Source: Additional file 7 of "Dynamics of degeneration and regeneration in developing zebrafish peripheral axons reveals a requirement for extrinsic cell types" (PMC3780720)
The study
The authors use a two-photon laser to cut the posterior lateral line (pLL) nerve in living, anaesthetised zebrafish larvae about 3 days old, follow the cut axons by time-lapse confocal imaging, and test what surrounding cell types do. The nerve carries sensory axons that innervate hair cells grouped in small skin organs called neuromasts.

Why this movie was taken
It is a closer view (40X objective) of a neuromast and the neighbouring nerve after the nerve was cut. The larva is double transgenic: neuroD::GFP labels the pLL axons and brn3c::GFP (a membrane GFP line) labels the hair cells. Both reporters are GFP, shown here in one greyscale panel. No drug or morpholino is mentioned. Each frame is a projection of a confocal stack. The caption gives one stack every 20 minutes between 78 and 96 hours postfertilization; the file's 26 frames would cover only about 8 to 9 h at that interval, so the exact span is unsure. No clock or scale bar is visible.

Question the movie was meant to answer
Does cutting the nerve affect the number and survival of the hair cells in a neuromast, and what happens to the axons beside it over the same period?

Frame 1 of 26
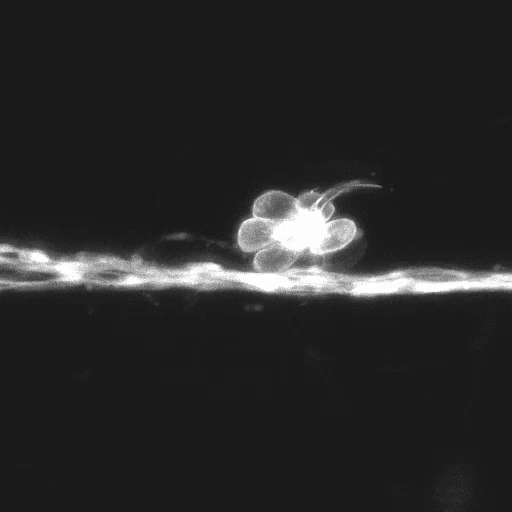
The neuromast is a skin organ that senses water movement, and its hair cells pass signals at their bases to afferent axons of the pLL nerve running alongside. Deflecting the apical hair bundle opens mechanotransduction channels, and the hair cell then releases glutamate onto the afferent endings. The afferent cell bodies lie in a ganglion near the ear, so cutting the nerve separates these distal axons from their source of supply. The movie asks whether hair cells need that innervation to survive, or whether only the axons are lost.

At this point the organ looks healthy. About six or seven hair cells, outlined by brn3c membrane GFP, form a rosette with smooth, rounded bodies. Their apices converge on an intensely labelled centre, probably stacked apical membrane and hair bundles, and long kinocilia sweep out from it. One dim cell on the nerve side may be a young hair cell with little reporter, or simply lie deeper.

The neuroD-labelled axons are still continuous, bundled strands with no clear fragmentation. The cut itself is not in view; if these are its distal axons, they are probably in the latent phase that precedes Wallerian breakdown in other severed axons. A thin process leaving the nerve toward the rosette may be an afferent branch.

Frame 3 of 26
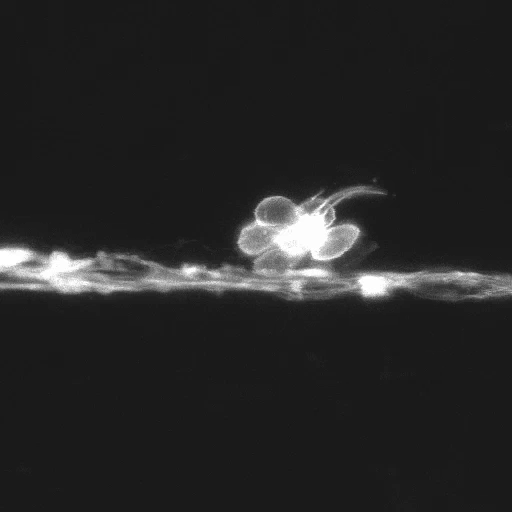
The cut axons probably remain in the latent phase, but they are starting to lose their even calibre. The neuroD-labelled nerve still runs unbroken past the organ, though its strands now stand apart around unlabelled spaces, perhaps occupied by Schwann cells, and compact swellings stud it. These swellings differ in position from one stack to the next, so they may be shifting or transient cytoplasm-filled varicosities. In other severed axons, failing transport and cytoskeletal breakdown produce such swellings before fragmentation; here that cause is a guess.

The thin process I suggested was an afferent branch becomes patchy and then almost disappears. Fine branches may be failing before the main bundle, although a focus shift could also hide it.

The hair cells show no matching damage: the bright rosette cells persist with smooth membranes and kinocilia. The dim cell on the nerve side now looks narrower and tapered, so it may be reshaping or just seen at another depth.

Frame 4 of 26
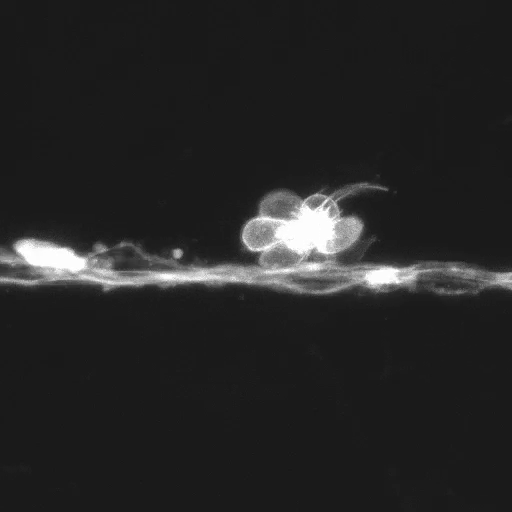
The cut axons are probably beginning to break down locally, while most of the bundle still holds together. Along the stretch before the neuromast, the outer neuroD-labelled strand has thinned into an uneven arch over an unlabelled space, and a round GFP-filled body now sits just off the nerve, perhaps a fragment pinched from a swelling. The lower strands remain continuous, so individual axons may be failing at different times.

Next to the thinned strand, a large, tapered, intensely labelled body has appeared where smaller swellings lay before. Axoplasm may have pooled or swellings merged, or the bright mass at the edge of view may have moved along the nerve. A phagocyte filled with GFP-positive debris is another possibility, but no cell marker here tests it. The swelling beyond the neuromast persists, though narrower, so not all of these swellings are short-lived.

The hair cells keep their rosette, smooth membranes and kinocilia; differences in their sharpness probably reflect depth rather than injury.

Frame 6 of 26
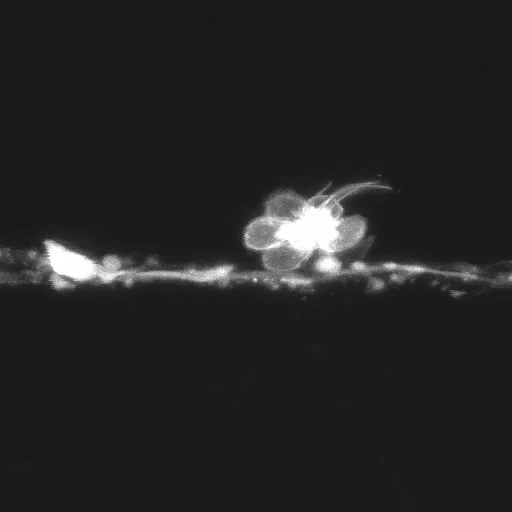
The severed axons have left the latent phase and are fragmenting one by one, the hallmark of Wallerian degeneration. The strand on the far side of the nerve became beaded beneath the neuromast first, while the rest of the bundle stayed continuous. By the next stack, nominally 20 minutes later, many strands had become rounded neuroD-labelled fragments, but stretches still run unbroken on either side of the organ, so the axons are not failing in synchrony and the collapse is unfinished. In other severed axons, SARM1-driven NAD+ loss followed by calcium entry and calpain cleavage of the cytoskeleton breaks the axon; that is probably the route here.

The large bright body moved about half a hair-cell length toward the neuromast, then stopped, shortened and became angular as the axons around it broke up. It was already filled evenly with GFP while the axons beside it were mostly whole, which fits axoplasm pooled in a swollen or retracting axon better than collected debris. A phagocyte that fed closer to the cut remains possible. The swelling beyond the neuromast was gone before the fragments appeared there.

The hair cells keep intact membranes, rosette and kinocilia beside the failing axons, so the breakdown has not visibly spread to them.

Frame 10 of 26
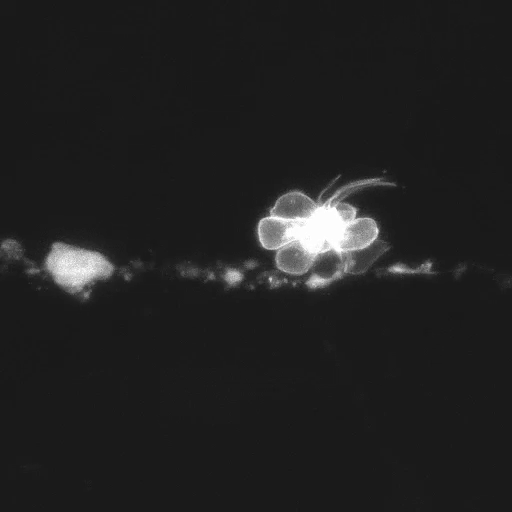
The last continuous axons have now collapsed, and degeneration is passing from fragmentation into loss of debris. One strand still ran past the neuromast a stack after the first fragments formed, then broke into beads along the visible nerve within one further interval. Since then the neuroD-labelled fragments have become smaller, dimmer and sparser, leaving gaps, while the hair cells hold most of their brightness, so bleaching is an unlikely cause. Phagocytosis, GFP leakage and quenching in acidic phagosomes are all possible.

The large body stays in one place. It first tapered into the surviving strand, then shortened once the strand was gone, and has since spread and begun to dim. Its continuity with that strand supports pooled axoplasm in a swelling spheroid, although a phagocyte diluting or digesting its cargo also fits.

The bright hair cells keep their membranes and kinocilia. A separate kinocilium, set apart from the main tuft, has about doubled in visible length over this stretch; it may be growing on a maturing hair cell, or the organ may be tilting to expose it. On the nerve side, the dim tapered cell is clearer and a second dim, rounded cell is now outlined beside it. They may be young hair cells, which in zebrafish neuromasts arise as pairs of sisters [PMC6433462], or cells unmasked by debris loss or tilt.

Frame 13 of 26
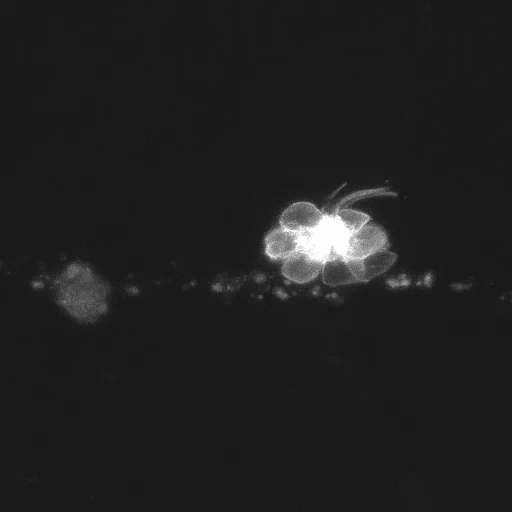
Axon debris is now being cleared piecemeal, and the large body has lost much of its GFP signal without disappearing. More than half of that signal went within one interval, with little change in projected area; it then faded slowly, becoming rounder and knobbly, with brighter spots at its margin. Sudden dimming suits GFP leaking through a ruptured spheroid membrane, or quenching in an acidifying phagosome; the marginal spots could be attached or engulfed fragments. Simple dilution looks less likely, though swelling in depth is possible.

The elongated neuroD-labelled remnants beside and beyond the neuromast have broken into separate clumps, and the bright fragment beneath it has gone. Many small fragments remain, so removal is slower than fragmentation was. No axon has visibly regrown here.

Most hair cells keep smooth membranes, and the kinocilia persist. The cell on the flank of the rosette now has an uneven outline and patchy interior, which may be early damage, though the change is slight. The two dim nerve-side cells have clearer membranes and persist across stacks, supporting real cells rather than debris. Their interior signal has not clearly risen, so unmasking or depth explains their clarity as well as reporter accumulation does, and the extra outlines do not prove new hair cells.

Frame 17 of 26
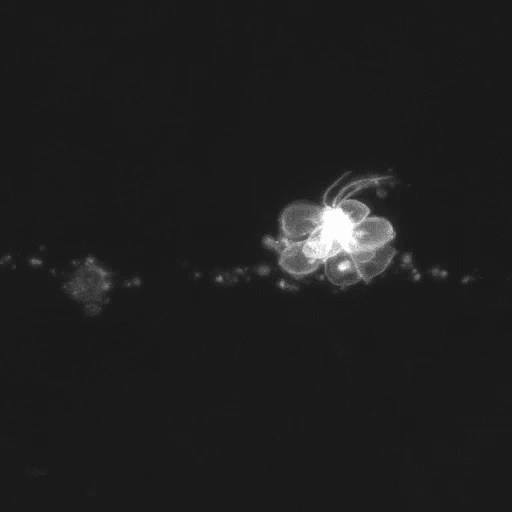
One hair cell has broken down while its neighbours survive. The cell on the flank of the rosette first became mottled, then split into rounded, brn3c-labelled bodies, and by the next stack only small clumps remained. This blebbing and rapid loss look like apoptosis followed by clearance, perhaps by supporting cells or a macrophage, both unlabelled here. A labelled body also appears among the kinocilia in the same stack as the break-up, so some debris may have been shed from the apical surface. Lost innervation, normal turnover or light damage could each be the cause; one death cannot separate them.

The neighbours keep smooth membranes, and kinocilia persist. The two dim nerve-side cells remain, their outlines sharpen, and their interiors become roughly half as bright again while an established hair cell changes little. That favours young hair cells accumulating reporter, though depth and stray debris signal still contribute. One stack after the break-up a compact bright spot appears over one of them and shifts slightly: engulfed debris, an internal GFP aggregate, or a fragment at another depth.

Along the nerve, the large body shrinks and fades to a ragged remnant with bright spots, consistent with continuing breakdown or digestion. Axon debris persists as sparse clumps, with no regrowth visible.

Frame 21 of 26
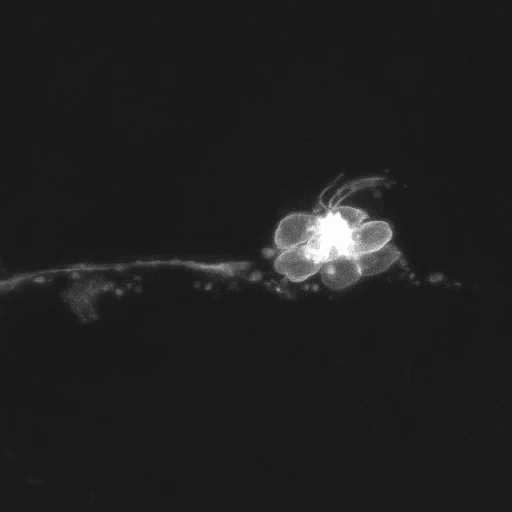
The nerve is regenerating: new neuroD-labelled axons are growing back along the degenerated path. A process enters from one side, spreads into a forked, growth-cone-like tip beside the large body one stack later, and within another interval nearly reaches the neuromast. It advances by two to three hair-cell lengths per interval. Its one-way arrival suggests that side leads to the ganglion, supporting my assumption that the axons here were distal to the cut. Near its tip the process looks doubled, so several axons may be bundled, or one may be branching. Unlabelled Schwann cells probably guide it.

Debris clumps remain alongside, so regrowth does not wait for complete clearance. The large body stays dim and becomes more angular, its identity unresolved.

No further hair cell is lost, so the remaining cells have outlasted hours without visible axons. The bright spot stays with its nerve-side cell while dimming, favouring internal material. The axons have not visibly contacted any hair cell.

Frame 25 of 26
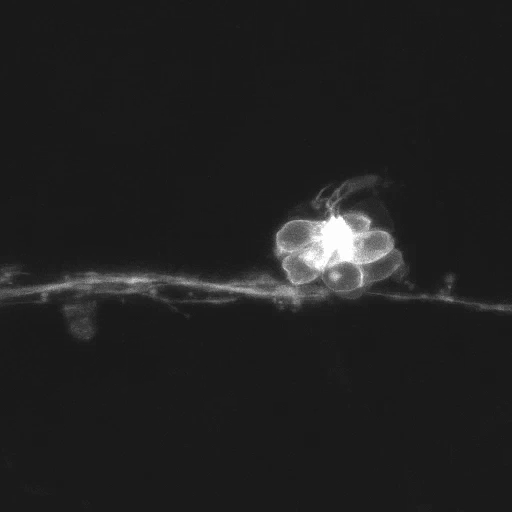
The nerve is rebuilding as a pioneer with followers. The first axon speeds up as it passes beneath the neuromast, covering three to four hair-cell lengths in one interval behind a broad growth cone, and leaves the visible nerve on the far side by the next. It trails only a thin, beaded shaft, so the doubled tip I described was probably a spread growth cone. A second group of neuroD-labelled axons enters about three stacks after the pioneer did, just as the pioneer passes beneath the organ. It advances as a loose fan at about two hair-cell lengths per interval, no faster than the pioneer, and by now forms a thick bundle up to the organ's base. Followers probably adhere to the pioneer and to unlabelled Schwann cells; in regenerating zebrafish motor nerves, pioneers do establish the path that followers use [PMC6008306]. A fine side process with a free tip suggests branching or exploration.

Distinct debris clumps are fewer, through clearance or masking by new axons. The large body persists, small and rounded.

Hair cells survive without further loss. The nerve-side cell carrying the bright spot now has a crisp membrane where it meets its dim neighbour, consistent with maturation or a focus change. Axons lie close beneath the hair cells, but this projection cannot show synapses or restored innervation.

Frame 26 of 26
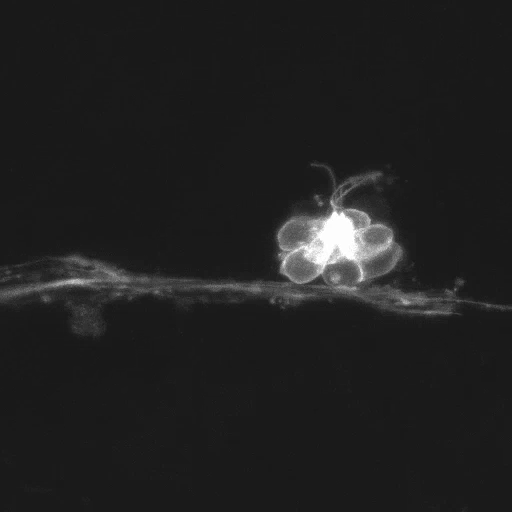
The follower axons have carried regeneration past the neuromast, rebuilding a multi-axon nerve along the degenerated path. In one interval their neuroD-labelled front moves from beneath the organ's base to about one and a half hair-cell lengths beyond it, roughly three lengths in all. That is faster than they moved on the approach and close to the pioneer's pace here, although the organ may have hidden their earlier front. The front ends in several fine tips, with only the pioneer's thin shaft continuing ahead, which fits growth along that axon and unlabelled Schwann cells. Toward the presumed ganglion side, the strands now spread apart, perhaps because more axons are arriving or the bundle is loosening.

The large body remains as a dim, ragged remnant, its identity still unresolved.

The surviving hair cells keep their membranes and kinocilia; the separate kinocilium now curves the other way, most simply because it swung, as the change comes in a single interval. The bright spot stays within its nerve-side cell. One hair cell died, but most outlasted the axon-free period, so short-term survival did not require continuous innervation. Whether the new axons form synapses remains untested; most run on past the organ. In another study of this nerve, a follower branched into the neuromast only about six hours after the leader had passed it [PMC12848573], so this movie may end too early to see reinnervation.

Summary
Lateral line hair cells signal to afferent axons whose distal parts depend on cell bodies near the ear. At the nominal 20-minute interval (longer if the movie spans the captioned 18 hours), the cut axons first stayed continuous, becoming uneven, swollen and dimmer by about 1 h (frame 4). The neuroD-labelled strands then broke up in turn: the first beads appeared by frame 5 (1.3 h), and the last strand past the neuromast broke between frames 7 and 8 (2–2.3 h), as expected for Wallerian degeneration. Fragments then dimmed and thinned out, probably partly through phagocytosis, but some remained for hours. One hair cell blebbed and broke up between frames 13 and 17 (4–5.3 h); its neighbours survived. A second dim nerve-side cell had become visible by frame 10 (3 h), and both dim cells later brightened. A pioneer axon entered at about frame 19 (6 h) and had grown almost to the neuromast along the old path by frame 21 (6.7 h). It passed the organ, followers entered about 1 h behind it, and by frame 26 (8.3 h) a multi-axon nerve ran beneath the hair cells. Unlabelled Schwann cells probably guided this growth; they help regrowing lateral line axons in other work [PMC4457030].

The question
Partly answered. About six hair cells are outlined at the start (frame 1), about seven in frame 13 and about six at the end (frame 26), so net number barely changes. That balance hides one death and one added outline, which may be a maturing cell or one previously obscured. Most cells keep intact membranes and kinocilia from frame 10 to frame 21, when innervating axons are largely gone, so short-term survival does not require continuous innervation. The axon result is clear: they degenerate (frames 4–13) and regrow (frames 19–26). With one neuromast, no uncut control and no synaptic marker, the movie cannot assign the death to denervation, exclude later loss or show restored synapses.

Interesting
1. One axon leads and others follow, while debris is still present (frames 19–26). The pioneer may provide a track, as pioneers do in regenerating zebrafish motor nerves [PMC6008306], and full clearance seems unnecessary. I am confident of the order, not of the dependence. Ablating the pioneer's growth cone, with Schwann cells labelled, would test whether followers stall.

2. A large GFP-filled body shifts briefly along the nerve, then stays put, loses more than half its signal in one interval and never vanishes (frames 4, 5, 10, 11, 26). It was evenly filled before the axons beside it broke and tapered into the last surviving strand, so I lean slightly toward a swollen axonal spheroid that ruptured; a phagocyte digesting axon debris remains possible. A macrophage reporter such as mpeg1 with a pH-sensitive axon label would separate these.

3. One hair cell dies while two adjacent dim cells become about one and a half to two times brighter inside (frames 13–21), a larger rise than in an established hair cell. A separate kinocilium also lengthens, mostly before that death (frames 2–10). This fits continued hair cell differentiation, which the paper's caption for a companion movie also reports during degeneration, but tilt and focus could contribute. My confidence is moderate for the young cells and low for any link to the death. Photoconverting existing hair cells and comparing cut with uncut sides would test it.

